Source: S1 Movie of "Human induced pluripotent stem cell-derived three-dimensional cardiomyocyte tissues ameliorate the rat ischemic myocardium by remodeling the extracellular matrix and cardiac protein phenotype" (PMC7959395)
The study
The authors coat cardiomyocytes derived from human induced pluripotent stem cells (line 253G1) with thin films of fibronectin and gelatin, build them into tissues about 10 cell layers thick, and test what these do when implanted on the infarcted hearts of immunodeficient rats.

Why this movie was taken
It documents the condition of the tissue itself around the time of transplantation. The caption refers to transplantation into rats, but the first and last frames show a culture plate, not an animal. According to the methods, 3 million coated cells are seeded in a 24-well culture insert with a semi-permeable membrane, set in a 6-well plate with medium, and grown for 4 days before use. Ordinary colour video, single view, no fluorescent marker; no labels, clock or scale bar in the frames seen. The frame interval is not stated, and the framing shifts between the first and last frames.

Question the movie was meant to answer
What does the tissue construct look like at the time of transplantation, and does it show any activity of its own?

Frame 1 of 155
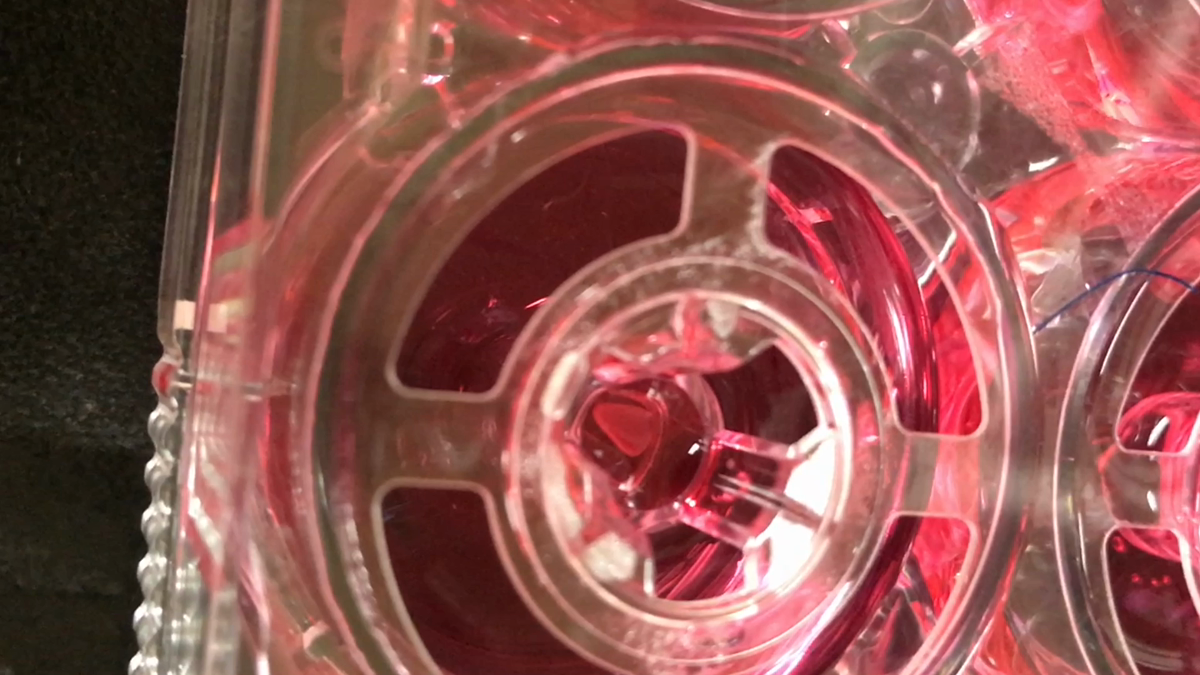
The system is a slab of human heart muscle built from iPSC-derived cardiomyocytes, about ten cell layers thick by design and kept in a culture insert bathed in medium from above and below. The fibronectin-gelatin film on each cell stands in for extracellular matrix: integrins can grip it, so cells stack and adhere within days instead of settling as a loose pellet. In cardiomyocyte cultures generally, cells then join through cadherin junctions and connexin gap junctions. Spontaneously depolarising cells, common in these immature cardiomyocytes, pass the action potential to their neighbours; calcium enters, the sarcoplasmic reticulum releases more, and sarcomeres shorten. If coupling is good, the whole slab should twitch as one, without pacing or nerves.

The movie asks whether this construct beats visibly before it is grafted. Here a paler, smooth-edged, roughly triangular patch lies over the insert floor beside a thin curved rim. It could be part of the tissue, or light returned by the tissue or the medium above it, and one still frame cannot tell these apart, so the tissue's own outline is not yet identified. Nor can a still show beating, synchrony or viability; repeated deformation relative to the insert would.

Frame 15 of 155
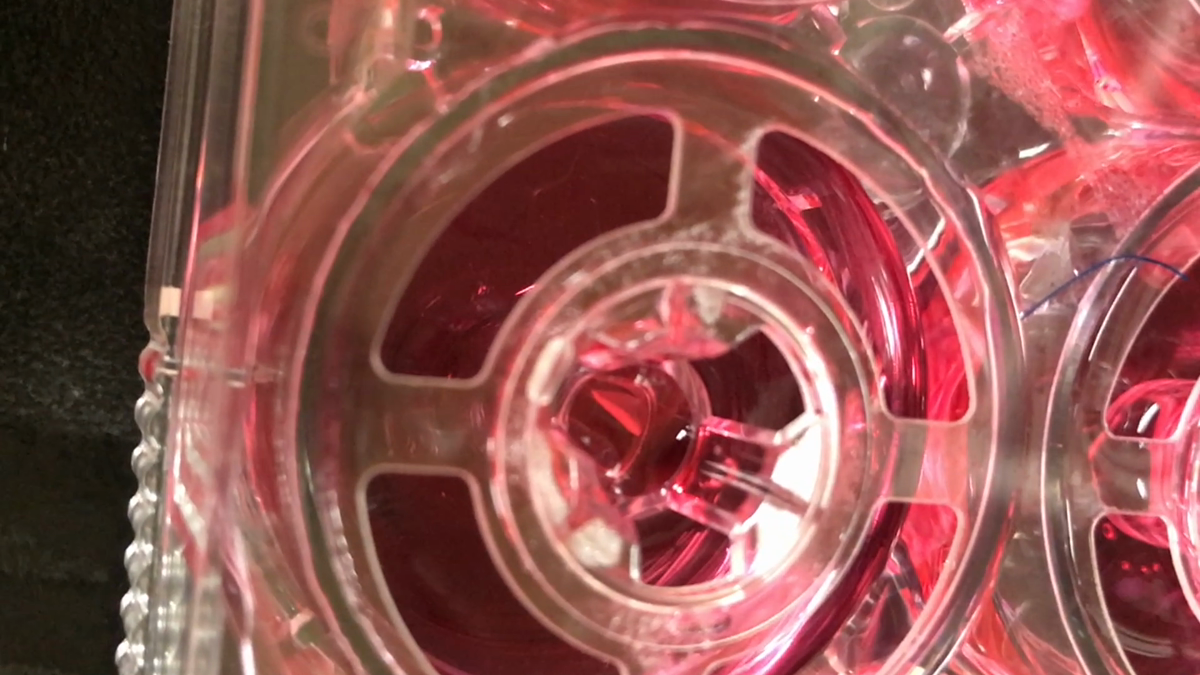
The construct is probably contracting here, although this interval holds only the shortening and the peak, not a complete beat. From about frame 2 the long edge of the pale patch sweeps toward the curved rim, reaches its limit by frames 8 to 9 and stays there through frame 15, with a bright leading band. The patch loses nearly half its area while the rim and nearby glints stay almost fixed relative to the insert, so camera drift does not explain it. A fainter patch of light beyond the rim shifts at the same time, so the disturbance reaches across the insert floor.

Muscle shedding half its visible area inside a still border is unlikely, so the patch is probably light returned by the tissue or medium surface, not the tissue's outline. If coupled cardiomyocytes shorten together, even a small twitch could tilt that surface or push the overlying liquid and reshape the reflection. A slight tilt of the plate or a disturbance of the medium could do the same. A return to the broad shape, and a repeat of the same movement, would favour spontaneous beating.

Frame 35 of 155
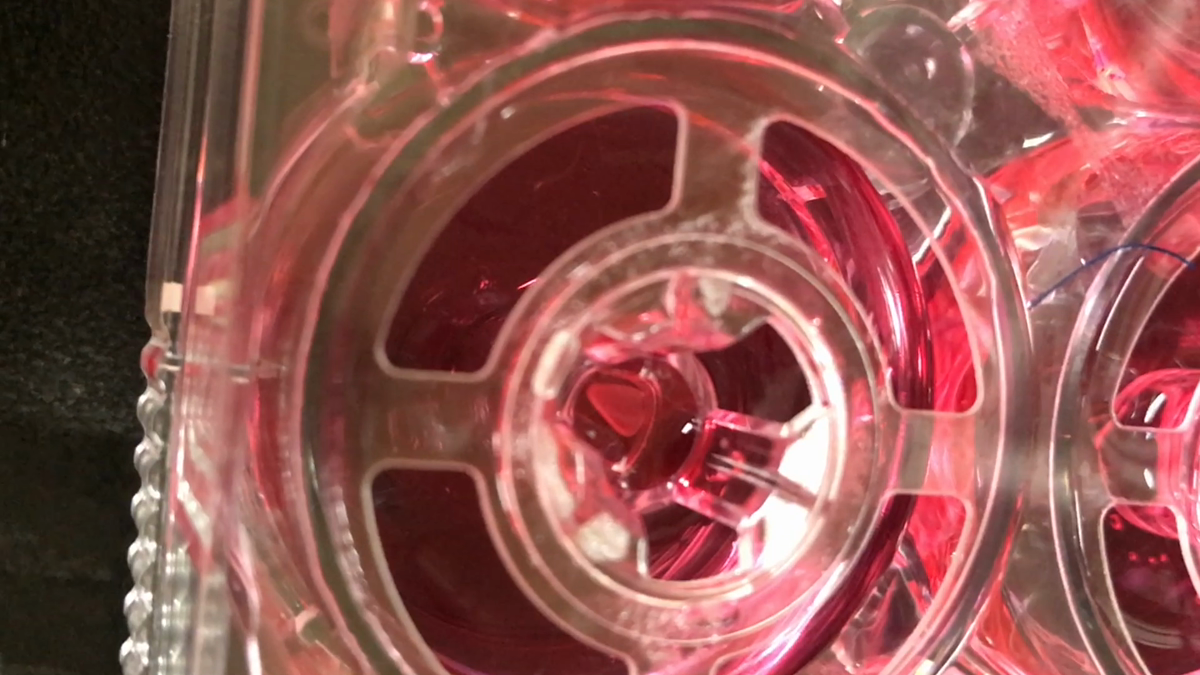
The construct now appears to be relaxing, which completes what is probably one spontaneous beat. The narrow reflection over the tissue widens steadily from frame 15 and by frame 35 is again a broad, rounded triangle much like the starting shape. Reflections from the medium in the surrounding well hold their form while the camera drifts, so tilt or sloshing of the whole plate is now less likely, though a local ripple inside the insert is not excluded.

The time course also suits muscle: the patch narrowed within about 8 frames but takes roughly 20 to reopen. In cardiomyocytes, calcium release is abrupt, whereas relaxation waits for SERCA and the sodium-calcium exchanger to clear calcium so that cross-bridges detach. In iPSC-derived cells this clearance is often slow because the sarcoplasmic reticulum is immature. A smooth single recovery hints at cells relaxing together, but the reflection cannot map synchrony. Rhythm still needs a second cycle.

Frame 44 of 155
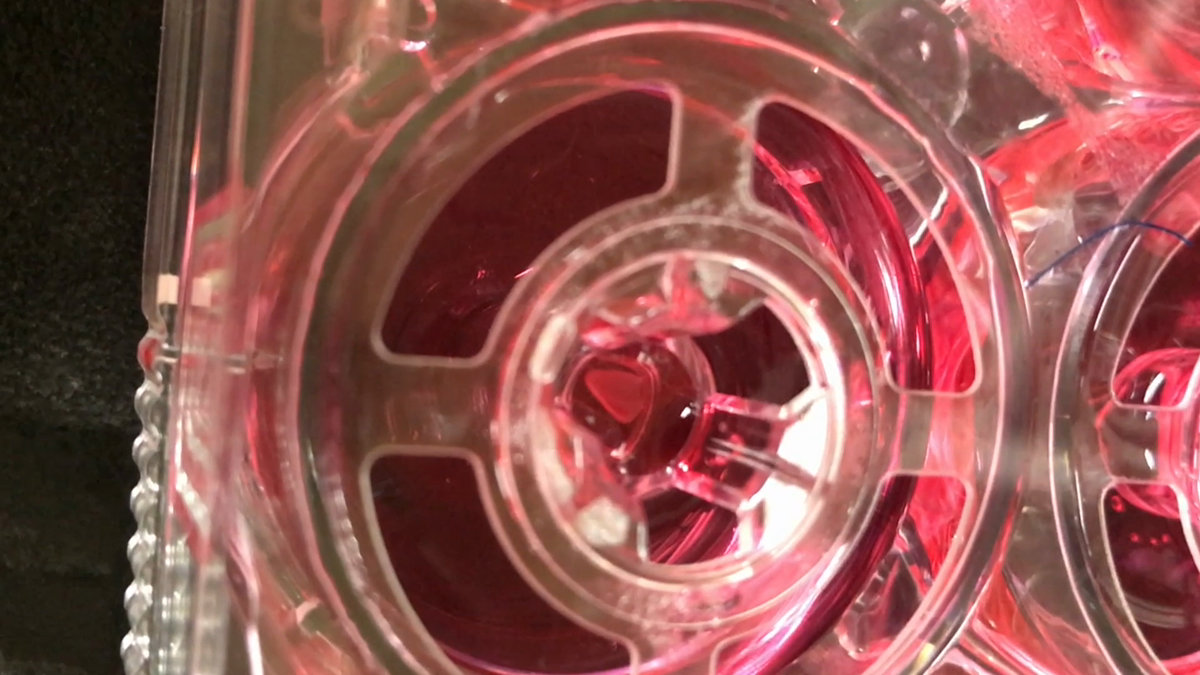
The construct appears to be at rest between beats. The reflection over it keeps its broad triangular form from frame 35 to frame 44, with at most slight further widening at the start, while the whole plate shifts only with the camera. Relaxation was therefore essentially complete by frame 35. This pause modestly favours muscle over a free ripple in the medium, which would more likely overshoot or fade through several swings, although a heavily damped disturbance could also settle this way.

If this is diastole, calcium in the cells is low and few cross-bridges are pulling. The membranes need not be idle: iPSC-derived cardiomyocytes typically have little of the inward-rectifier potassium current that holds adult ventricular cells at rest, so funny current and calcium-driven sodium-calcium exchange can depolarise them slowly toward the next action potential. None of that is visible here. A second abrupt narrowing would test it, and the rate stays unknown without a frame interval.

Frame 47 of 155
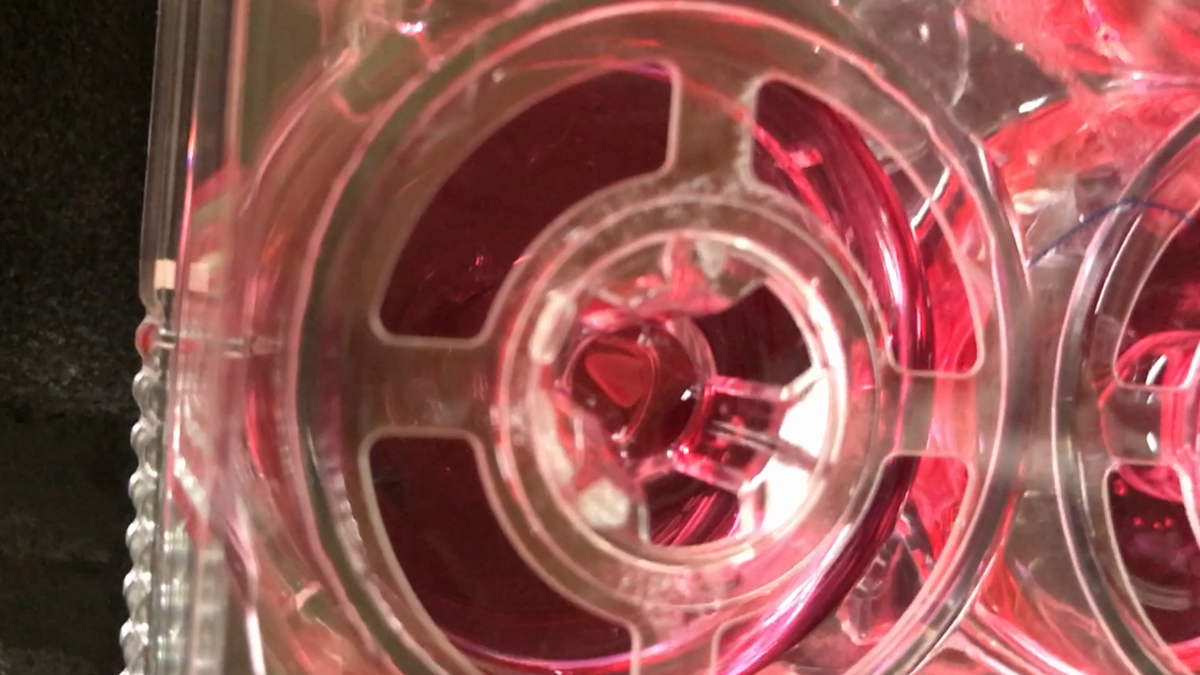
The construct still appears to be in its resting phase, with no second contraction. From frame 44 to frame 47 the reflection over it stays a broad triangle while the whole plate shifts with the camera. Its long edge does not start toward the curved rim, as it did in the first shortening; if anything the patch is very slightly larger.

If the first narrowing was a beat, the next onset comes more than about 45 frames after it, so the pacemaking cells are still drifting toward threshold. The rest has already outlasted the shortening by several times, which fits slow automaticity but does not establish it. A true upstroke should carry the long edge most of its way toward the rim within the next several frames, as it did the first time; a steady broad shape would mean the tissue is simply quiet.

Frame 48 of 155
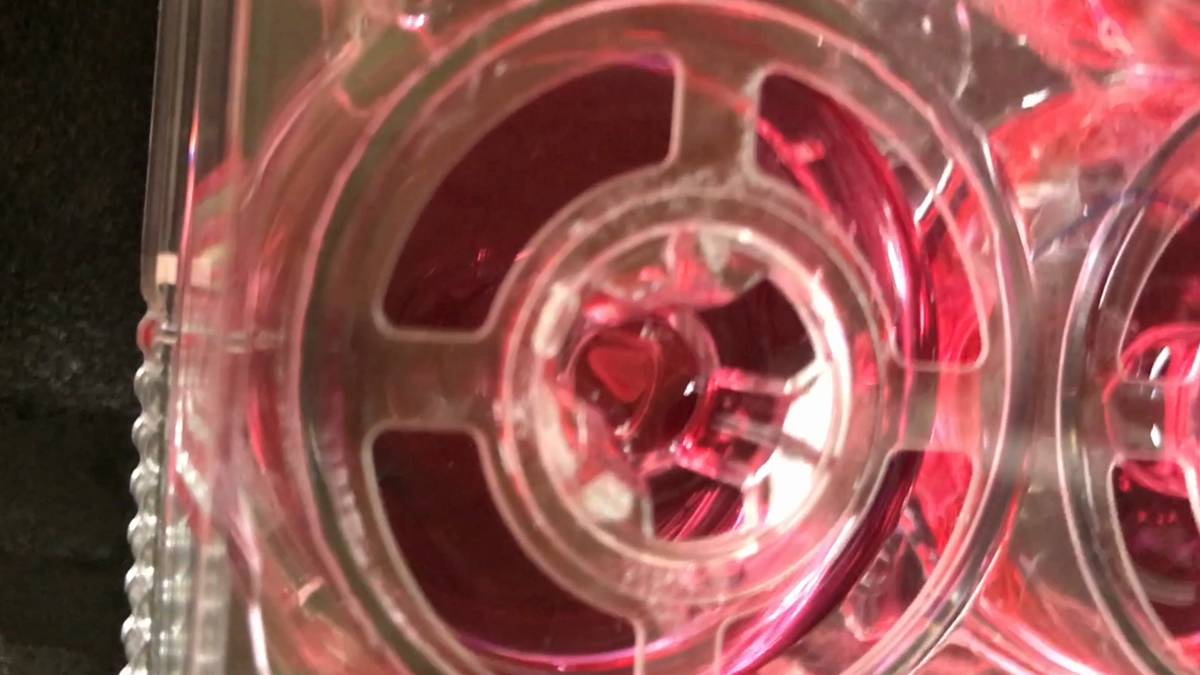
The construct still shows no second contraction. From frame 47 to frame 48 the reflection over it stays a broad triangle reaching almost to the curved rim, while the whole plate shifts and blurs together, as expected from hand-held camera motion.

One frame is too short to exclude an upstroke starting now, because the earlier narrowing took up to about 8 frames. If the tissue is the source of that change, its cells are most simply read as still in diastole, with cytosolic calcium too low to recruit many cross-bridges. Rhythm remains untested: a single earlier cycle cannot separate a slow pacemaker from one isolated disturbance of the medium.

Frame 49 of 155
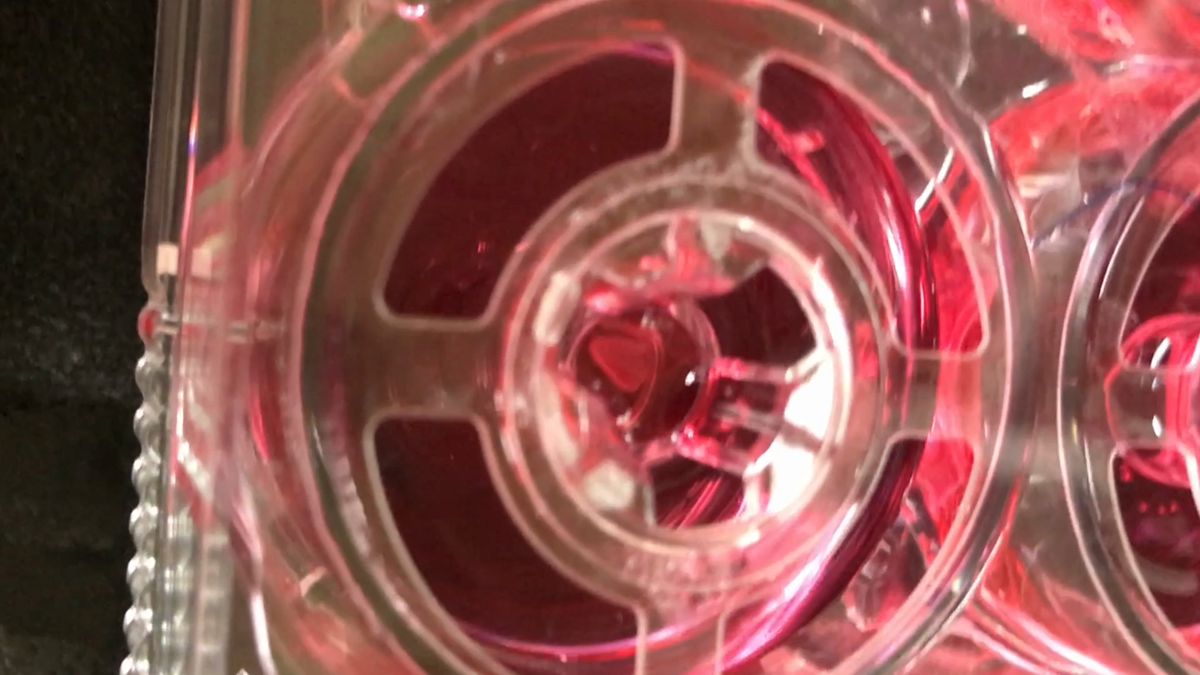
The construct remains at rest, with no sign of a second upstroke. From frame 48 to frame 49 the reflection over the tissue keeps its full area, and its long edge lies as far from the curved rim as before. The camera is swinging quickly here, so small changes in the gap beside the rim come from the blur and the new viewing angle, not from the muscle.

The cells are most simply read as still in diastole. Pacemaking cells may be depolarising, but nothing here reports membrane potential. During this swing only a large, fast movement of the long edge toward the rim could be trusted as a beat.

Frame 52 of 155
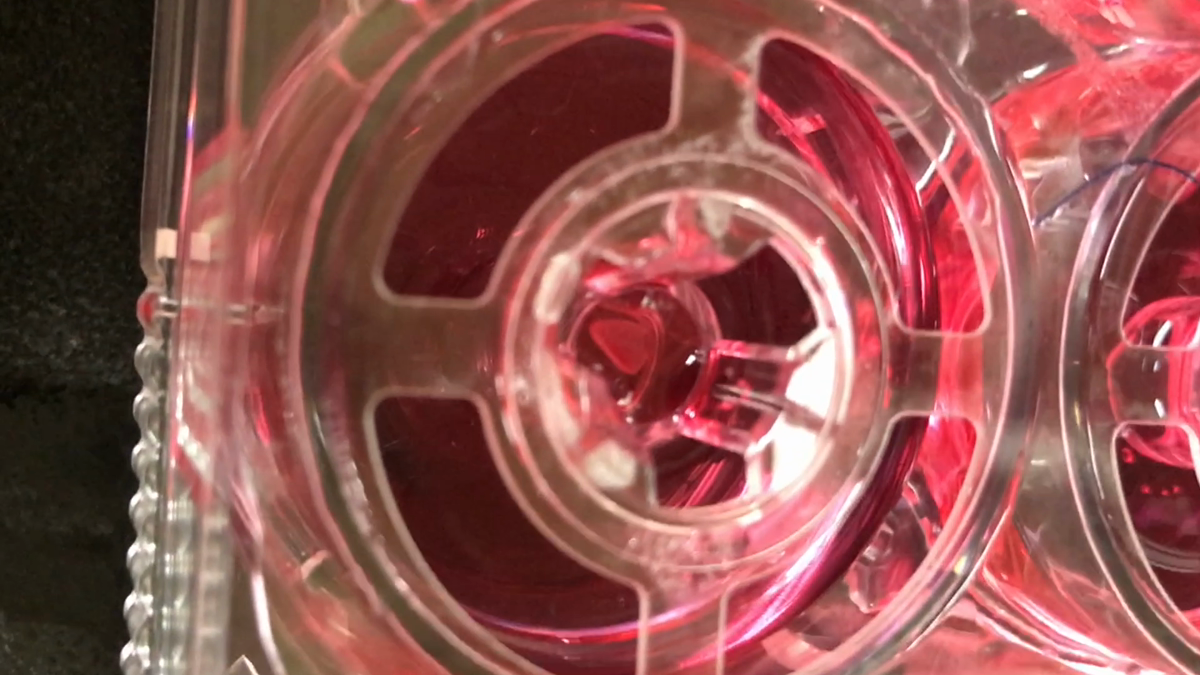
The construct does not contract in these frames and is most simply read as still resting. From frame 49 to frame 52 the reflection over the tissue keeps almost all of its area, and its long edge stays far from the curved rim, where the first shortening had carried it well inward within a similar few frames. The fast camera swing changes how features at different depths line up, which can make the patch look slimmer.

A full-sized beat can therefore be excluded here, although a very small one could hide in the change of view. About 50 frames have passed since the first onset. If that was a beat, the pacemaking cells fire slowly and leave the tissue relaxed far longer than it is shortened. One event still cannot separate slow automaticity from a single disturbance of the medium.

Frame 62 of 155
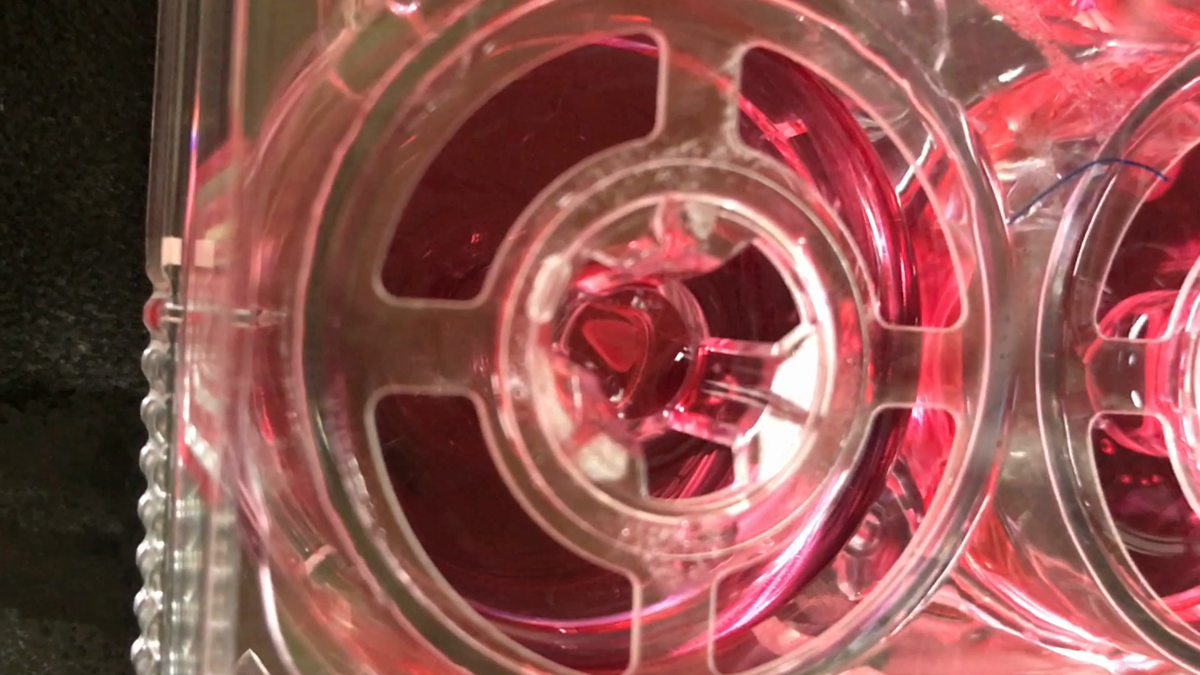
The construct stays at rest, with neither a contraction nor a relaxation between frame 52 and frame 62. The reflection over the tissue remains a broad triangle. It becomes slightly smaller and its long edge shifts a little, slowly and in one direction, while fixed parts of the insert shift relative to each other as the camera settles, so the change belongs mostly to the viewing angle.

A twitch should move the long edge quickly toward the rim and then let it return, and neither limb is seen. If the cells are alive and excitable, they are in a long diastole, with calcium low and few cross-bridges attached. Only a small twitch could be hidden by the changing view.

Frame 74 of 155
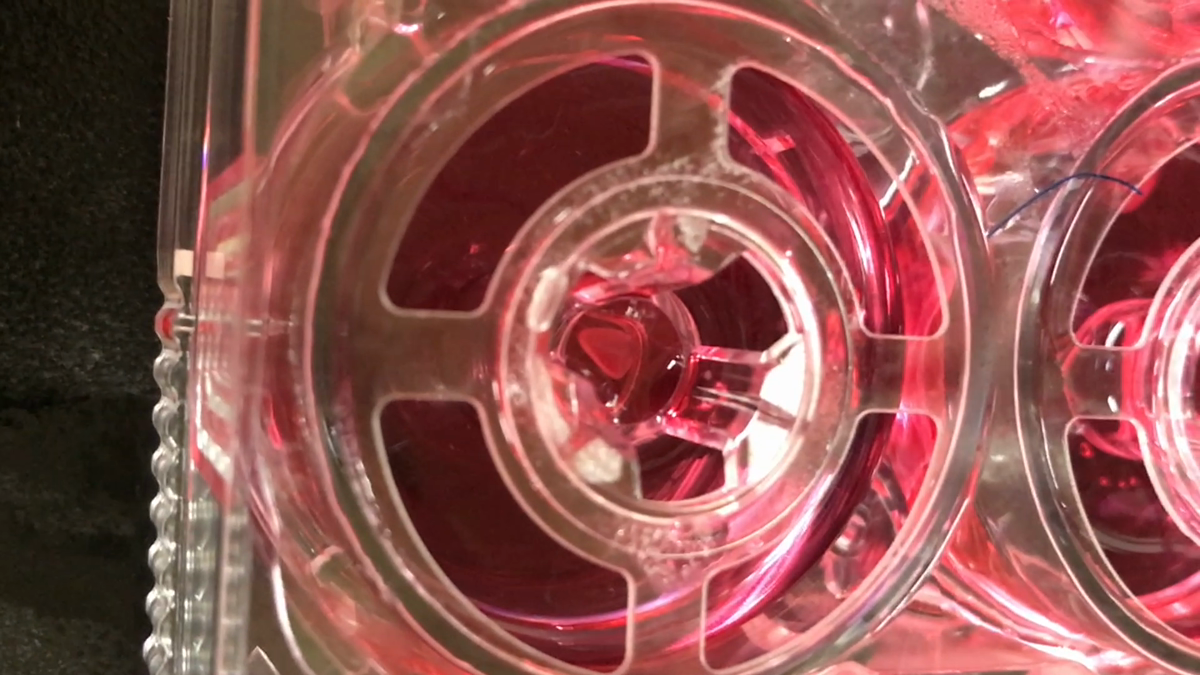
The construct shows no contraction and is most simply read as resting. From frame 62 to frame 74 the reflection over the tissue keeps its broad triangular form. A small drift of its long edge ends by about frame 66, when the view settles, and it then holds still while the plate and insert shift together with the camera.

If the first event was a beat, the tissue has now been relaxed for about 40 frames. Calcium would be low and few cross-bridges attached, while pacemaking cells drift slowly toward threshold. The stillness argues against continuous sloshing of the medium and against rapid, disorganised twitching large enough to move the surface, since either should keep reshaping the reflection. It adds little on rhythm, because only one clear event has occurred so far.

